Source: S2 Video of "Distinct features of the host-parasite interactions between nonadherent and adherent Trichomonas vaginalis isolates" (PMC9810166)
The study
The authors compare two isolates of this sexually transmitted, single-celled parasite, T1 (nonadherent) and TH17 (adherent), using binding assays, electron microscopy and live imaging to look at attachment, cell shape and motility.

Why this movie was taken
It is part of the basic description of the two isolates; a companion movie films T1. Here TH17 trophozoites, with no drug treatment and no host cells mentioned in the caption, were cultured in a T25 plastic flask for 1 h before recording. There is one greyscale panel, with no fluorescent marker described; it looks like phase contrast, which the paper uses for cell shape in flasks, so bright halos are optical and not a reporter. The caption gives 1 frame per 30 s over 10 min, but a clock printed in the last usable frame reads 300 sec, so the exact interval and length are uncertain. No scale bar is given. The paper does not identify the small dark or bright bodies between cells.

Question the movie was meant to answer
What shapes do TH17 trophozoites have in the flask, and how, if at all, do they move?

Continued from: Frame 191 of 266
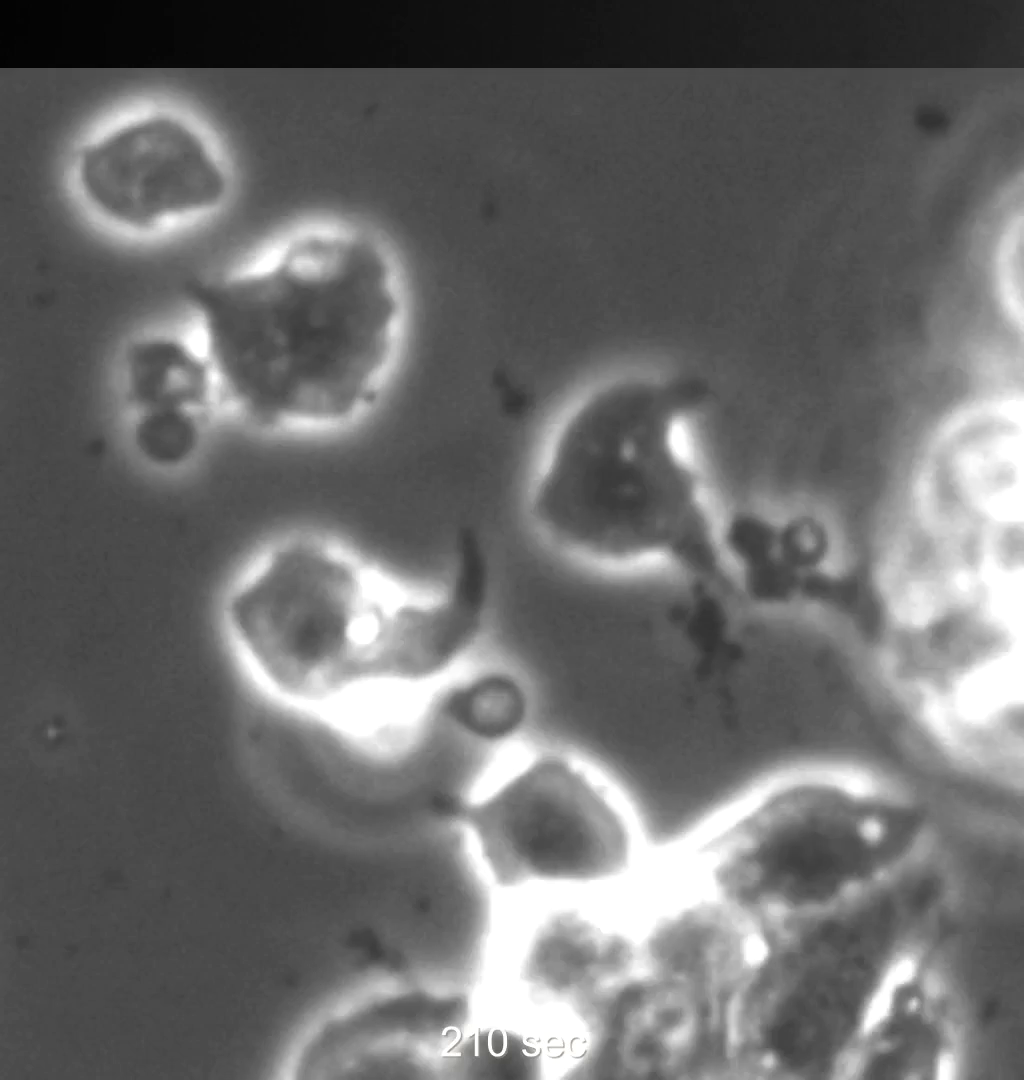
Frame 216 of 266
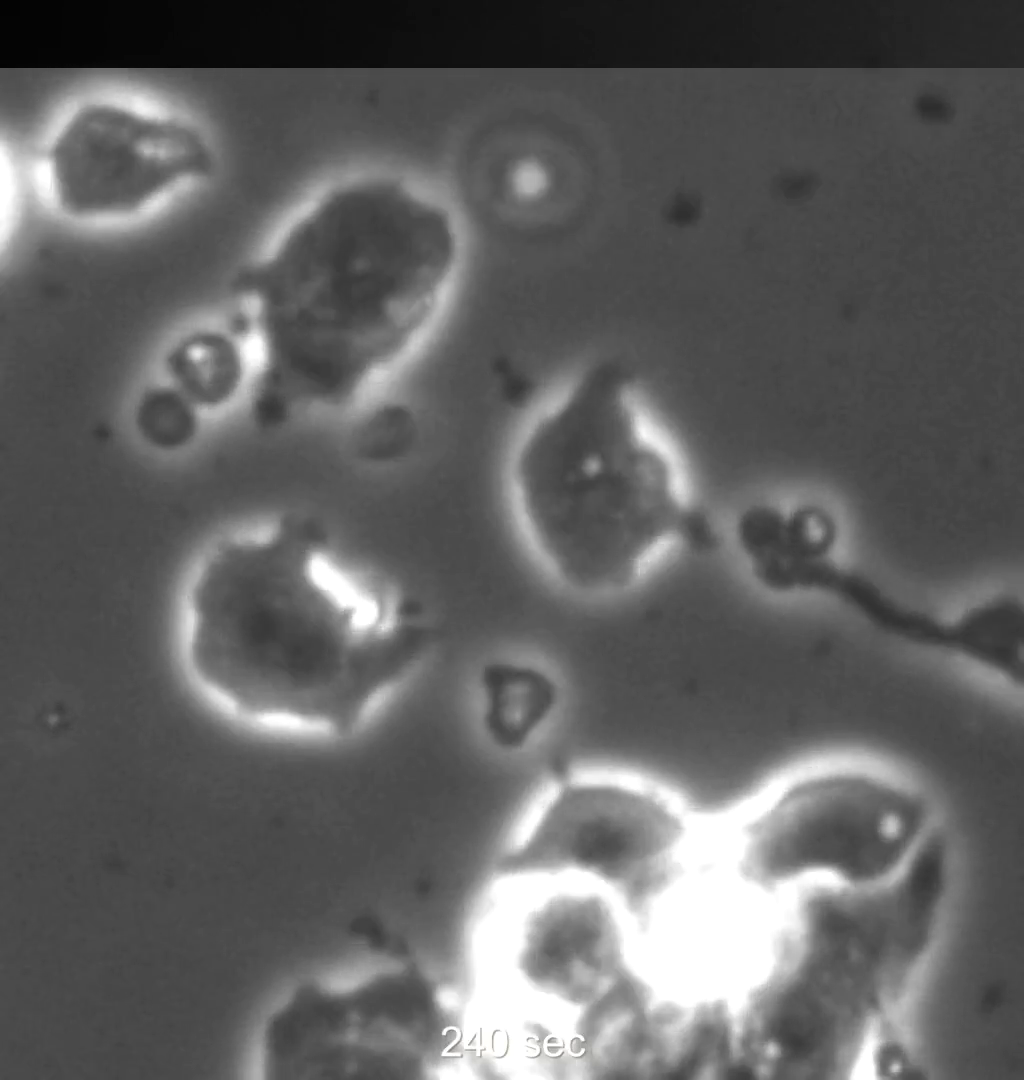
The former drop-shaped trophozoite takes back its arm and spreads again, so its uneven contraction was temporary. First the pale bridge darkens, helped by passing glare clearing, and the horn swings outward as a straight tail; then, by 240 sec, the tail shortens while the margin widens into blunt corners. Renewed actin-driven protrusion after the tail's hold weakened would explain this. The bright particle stays beside a persistent cleft, again against engulfment.

The outer neighbour withdraws while its process, still held at the sphere clump, thins into a long tail, probably a rear adhesion under tension. The upper cluster cell fills its concave side. Its granular tether remnants disappear, so my suggestion that they were firmly stuck no longer holds.

The partner flattens into a cap against the cluster. In the distant pair, the lower cell elongates and advances beyond shared drift; one adjacent sphere moves with it while another stays, suggesting it is being towed.

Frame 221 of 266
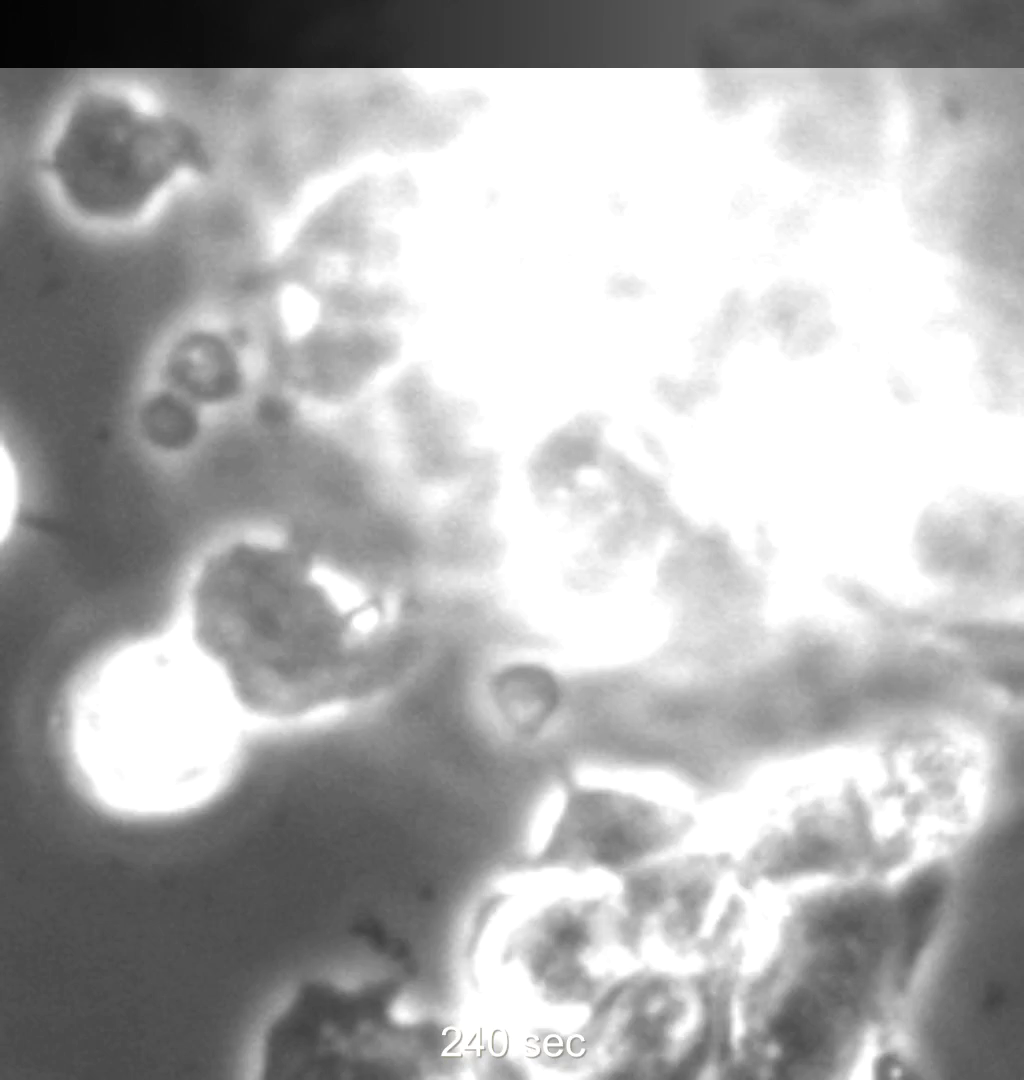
The attached trophozoites keep adjusting while loose material streams over them. An intensely bright sphere, probably a tall trophozoite barely touching the plastic, now lies against the former drop-shaped cell. That cell narrows and loses blunt corners, and its margin looks concave at the contact; glare may exaggerate the indentation, so neither adhesion nor pushing is established. Its bright cleft persists, so the wider reshaping has not closed it.

In the distant pair, the upper cell rounds its main body and loses the bright strip inside its tapered end, leaving a short hooked projection. Local contraction around a held tip would fit. The small triangular body near the partner becomes round, so it changed shape or turned over.

With the glare gone from the lower cluster, the partner still holds its place as a more angular cap. A granular body now overlies or abuts the former sheet's outer end. A large out-of-focus aggregate hides most of the upper cluster cell and the outer neighbour's tail, so their paleness says nothing about detachment. The clock still reads 240 sec.

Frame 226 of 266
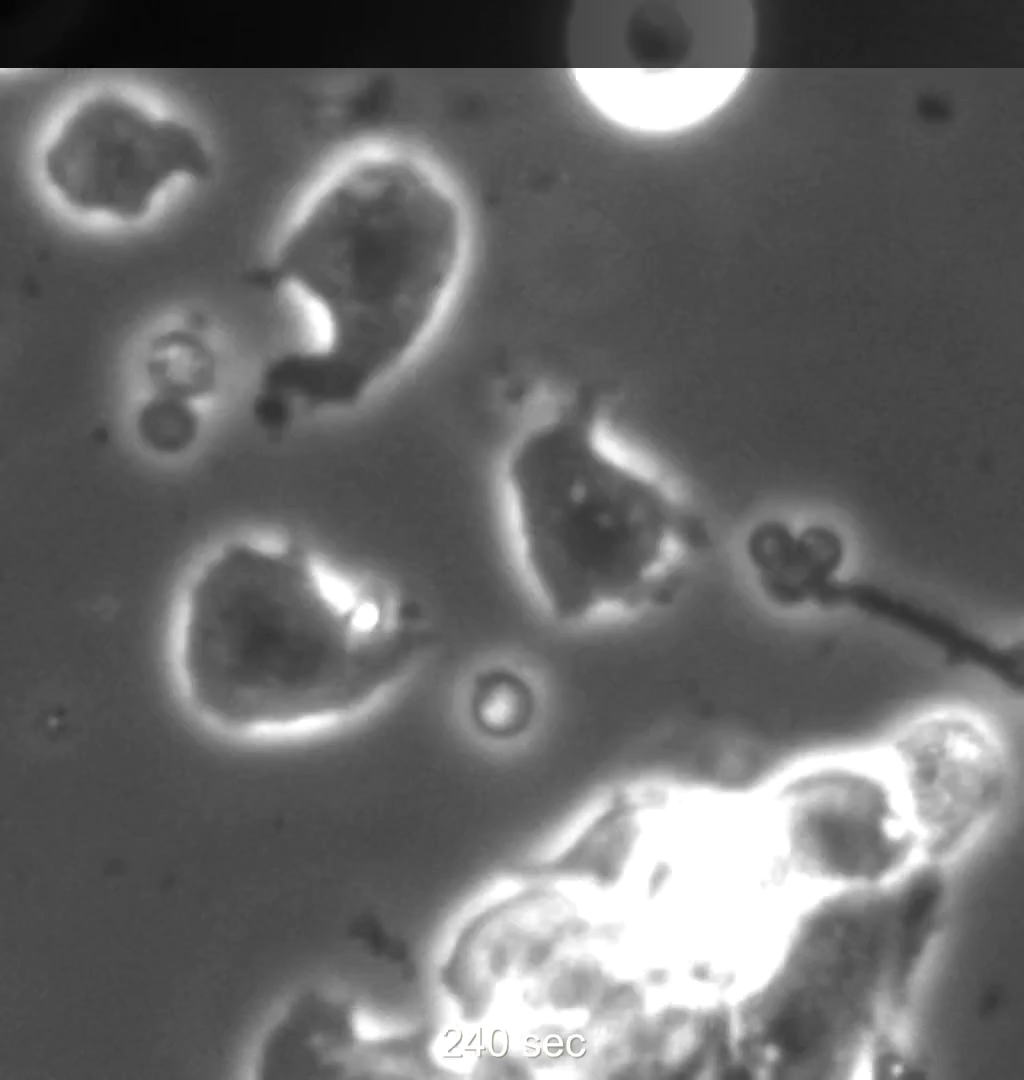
The attached trophozoites have held on beneath the passing aggregate. The upper cluster cell is still flat, with straight sides and pointed corners, as if its margin were stretched between anchors. The outer neighbour's process also survives as a thin, nearly straight strand ending at the sphere clump, which supports a rear adhesion under tension.

The former drop-shaped cell has lost contact with the bright sphere and bulges smoothly where it looked indented, so that contact was brief and left no lasting deformation. Its opposite end tapers to a point beside the persistent cleft.

In the distant pair, the lower cell is bean-shaped around a bright hollow, with a dark arm reaching a small sphere; contraction between held ends would fit. The upper cell keeps its hook, while its margin becomes more scalloped.

The former sheet's visible part now looks rounder and more compact, perhaps from contraction. Intense glare hides most of the partner, so its rounding or detachment cannot be judged. The clock still reads 240 sec.

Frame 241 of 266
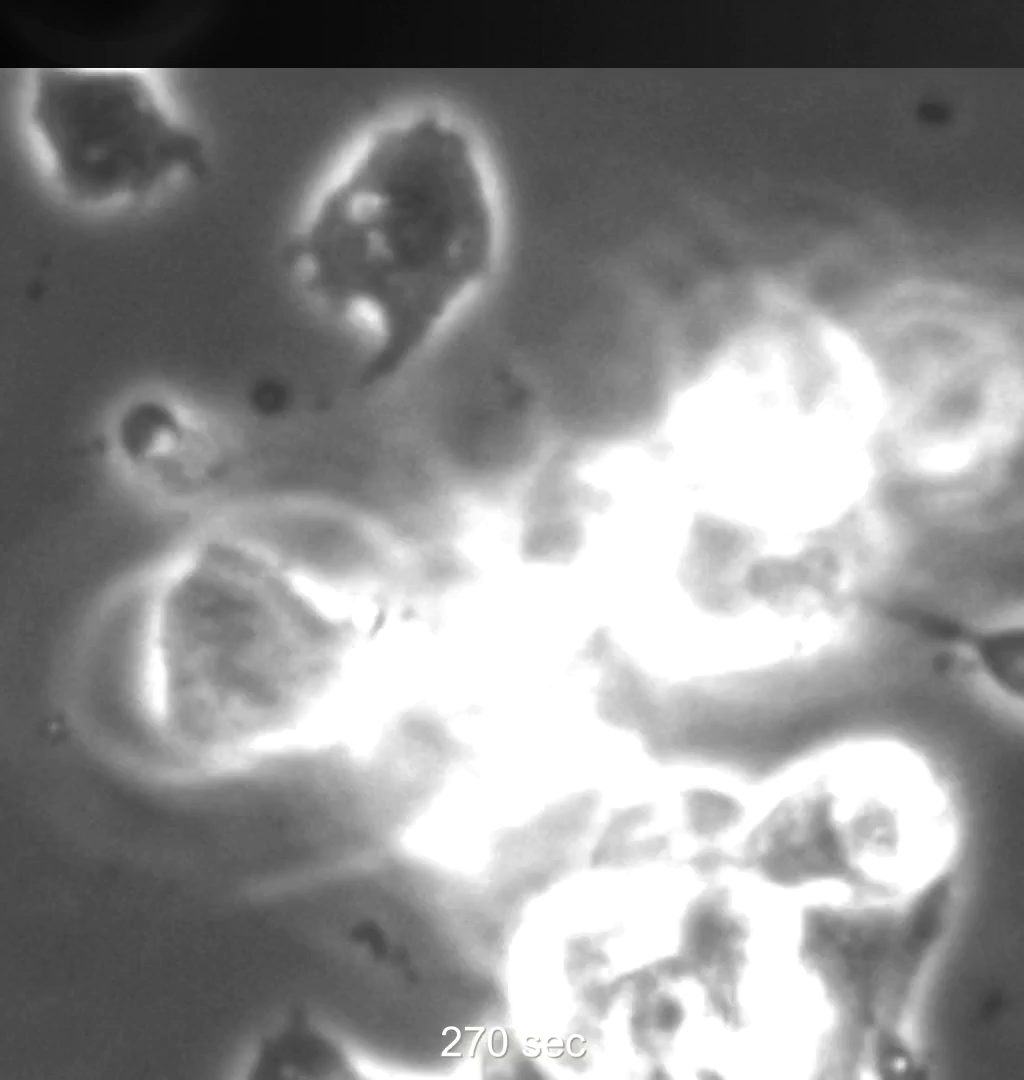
The lower trophozoite of the distant pair lets go of a held end, another release by an already spread cell. Its hollow opens into an angular concavity and then fills. The dark arm leaves its small sphere and becomes a short tapered tail, while the sphere stays almost in place. Rear retraction with renewed protrusion, probably actin-driven, would explain this, and the body keeps advancing; any earlier towing has ended. Pale bodies now inside it could be vacuoles or overlying material. Its companion briefly extends a longer, knobbly projection, then shortens it.

The outer neighbour's body comes back toward its tail, which shortens and thickens at the base. The tail still ends at the sphere clump, but the clump itself jogs and turns, so the tail seems to hold loose spheres rather than a point fixed on the plastic.

The upper cluster cell draws out to a point toward the lower cluster and rounds that end again, and the former drop-shaped cell regains angular corners. The partner reappears as a flat cap, so glare had only hidden it. A granular body over the former sheet becomes strongly haloed, perhaps rounding up.

At 270 sec a large out-of-focus aggregate covers the centre, so contacts there cannot be judged.

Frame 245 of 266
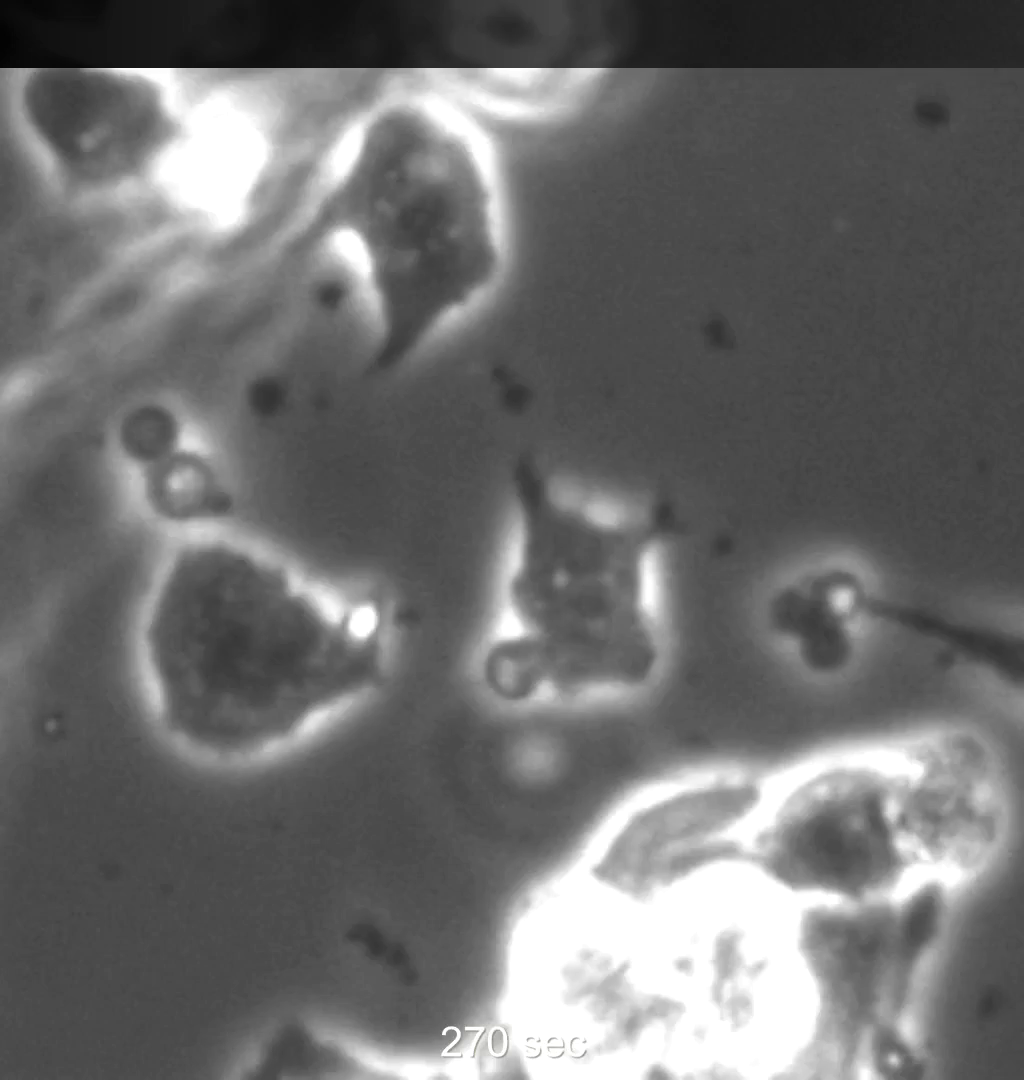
The upper cluster cell proves still attached and spread, held out between corners, now that the aggregate has moved off within the same 270-sec reading. It has become four-cornered, with nearly straight sides and a thin dark process at one corner, as expected if its margin is under tension between a few adhesions. It has also moved on toward the lower cluster, and a ring-like sphere at another corner, either touching or overlying it, is probably the loose body that lay near the partner, now reached by the advancing cell. The outer neighbour's tail still ends at the sphere clump, which has itself shifted toward the lower cluster, so that end is not firmly anchored.

In the distant pair, the lower cell re-forms a bright side hollow and broadens the base of its tail, so the earlier filling was temporary. Most of its pale inclusions have faded, but one stays within the body as the cell travels, which fits a vacuole or an attached sphere better than loose overlying material. A bright mass hides its companion's projection.

The granular body by the former sheet loses much of its halo and lies farther outward, which weakens my suggestion of rounding up; it may be flattening or simply shifting. The former drop-shaped cell and partner hold their places. Intense glare still obscures the lower cluster.

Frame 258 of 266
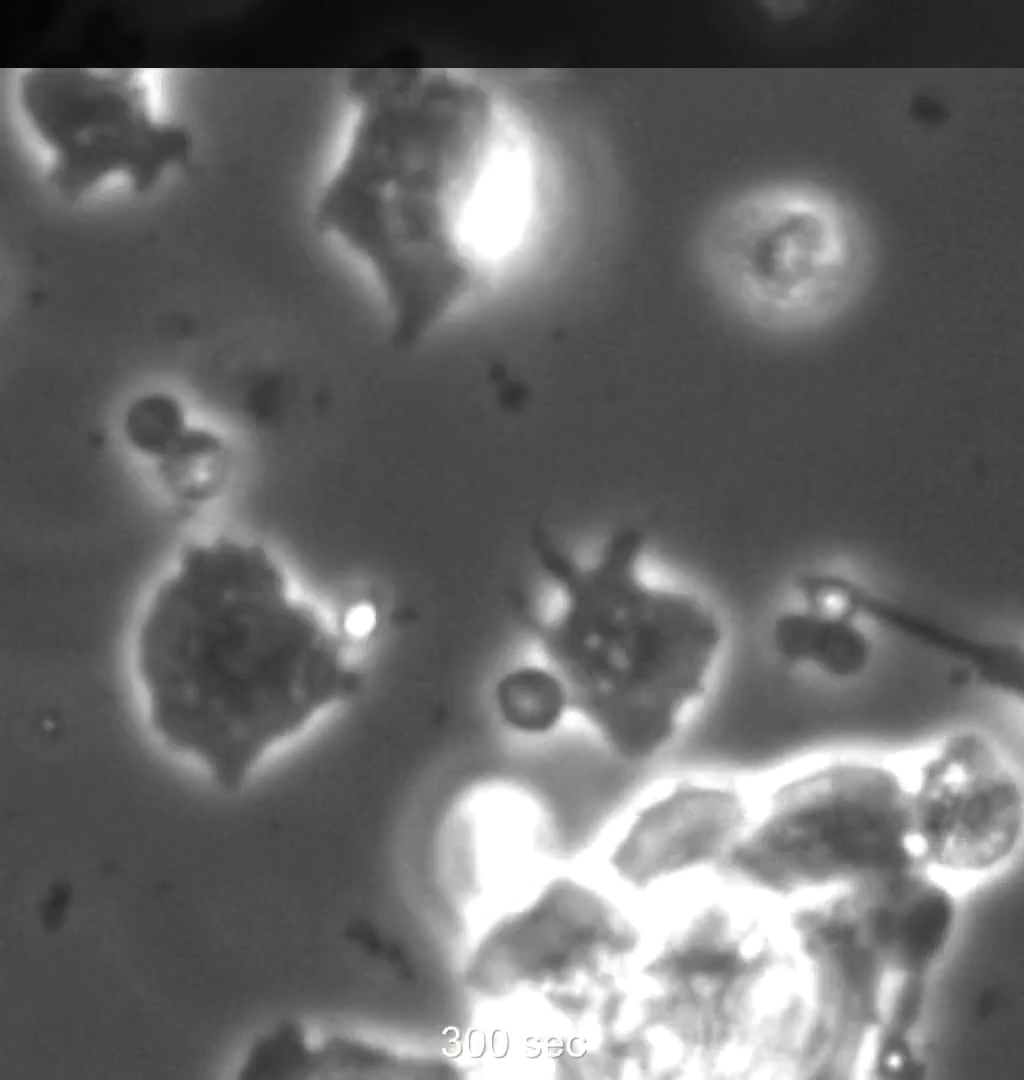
The attached trophozoites now carry more, smaller points along their edges, as if each margin is held at many small adhesions and pulled in between; short actin-based protrusions would look similar. The upper cluster cell keeps crawling toward the lower cluster and loses its four-cornered shape, first gathering into a compact body, then growing or keeping two horn-like processes on its trailing side and a taper at its front. Its ring-like sphere now stands clear as a separate, in-focus body, so it was touching or overlying the cell, not held inside.

The former drop-shaped cell extends a new point opposite its ragged upper margin and draws back from the bright particle, which stays in place, as expected of a particle stuck to the plastic.

In the distant pair, the lower cell refills its side hollow, leaving a sharp side corner, and its companion frays into several blunt projections.

The outer neighbour's tail still reaches the sphere clump at 300 sec. Clearing glare exposes a flat, angular cell in the lower cluster, beside a newly arrived bright body.

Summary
TH17 trophozoites behave as amoeboid, adhesive cells: they flatten, pull against a few contacts, release some and spread again. Actin-driven protrusion with edge retraction would explain this, but neither was labelled, and T. vaginalis appears to lack myosin genes (PMC5583752), so actomyosin is not an obvious motor. The printed clock runs from 0 to 300 sec, with about five separate images per 30-sec label; the true interval is uncertain.

At 0 sec, rounded and drop-shaped cells sat beside a cluster already containing spread cells, at whose base lay two still cells with large nuclei, probably host epithelial cells although none are mentioned. The drop-shaped cell and a bright clump then parted, and the cell crawled away. By 90 sec, flattened cells packed the upper cluster into a nearly continuous sheet. Between 90 and 120 sec, a forked cell crawled to the cluster, and bright seams showed that its members had stayed distinct. From 150 to 180 sec, the sheet pulled away, leaving a tether that broke by 210 sec. An outer cell drew out a long tail, visible by 240 sec and still ending at a small-sphere clump at 300 sec. From about 240 sec the upper cluster cell crawled toward the lower cluster. Loose round cells and bright aggregates came and went throughout.

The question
The movie answers the shape question clearly for this field, and the motility question partly. TH17 is mixed: rounded and drop-shaped cells (frame 1), and flat amoeboid forms that become angular, bean-shaped, tailed or spiky (frames 161, 216 and 258). Shape reverses between successive images. In other work, TH17 also became amoeboid on glass within 10 min and crawled by pseudopod-like protrusions (PMC10434240).

Spread cells crawl slowly relative to stationary particles. The former drop-shaped cell shows this (frames 12–32 and 161–258), as do the forked cell (52–117), the distant lower cell (131–258) and the upper cluster cell (226–258). Some of these cells spread and crawled on open plastic, but clustering cannot be called independent of host cells. Loose cells also move, but flagella are unresolved, so swimming cannot be separated from drift. Without a scale bar or secure timing, speeds cannot be given: the total could be 5 min by the clock, 10 min by the caption, or over 20 min if images are 30 s apart, as in the T1 companion. There, sampled views over an hour show rounded or oval, haloed parasites and no comparable spread ones.

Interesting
1. Crawling cells differ in persistence. The former drop-shaped cell moves toward the cluster, then back past the stuck bright particle, whereas the distant lower cell travels nearly two cell widths with little turning. This could be local search in one and directed or polarised crawling in the other. I am fairly sure of both paths, not of their purpose. Long, sparse-field tracking, with and without host cells, would test it.

2. Separating cells leave long tethers or tails. One breaks into granules; another ends at a sphere clump that shifts and turns, so its end is not fixed to the plastic. They may be retraction fibres that deposit membrane, stretched cell contacts, or in some cases a projecting axostyle. The strands are clear, but their nature is uncertain. Membrane, actin and tubulin labels, scanning electron microscopy and actin inhibitors would help.

3. Margins look spikier by 300 sec. This could reflect many small adhesions, filopodia, or stress from light or cooling. I am moderately sure of the change, since some margins were scalloped earlier, and unsure of its cause. Interference reflection microscopy with live actin labelling, at controlled temperature and varied light dose, would distinguish these.

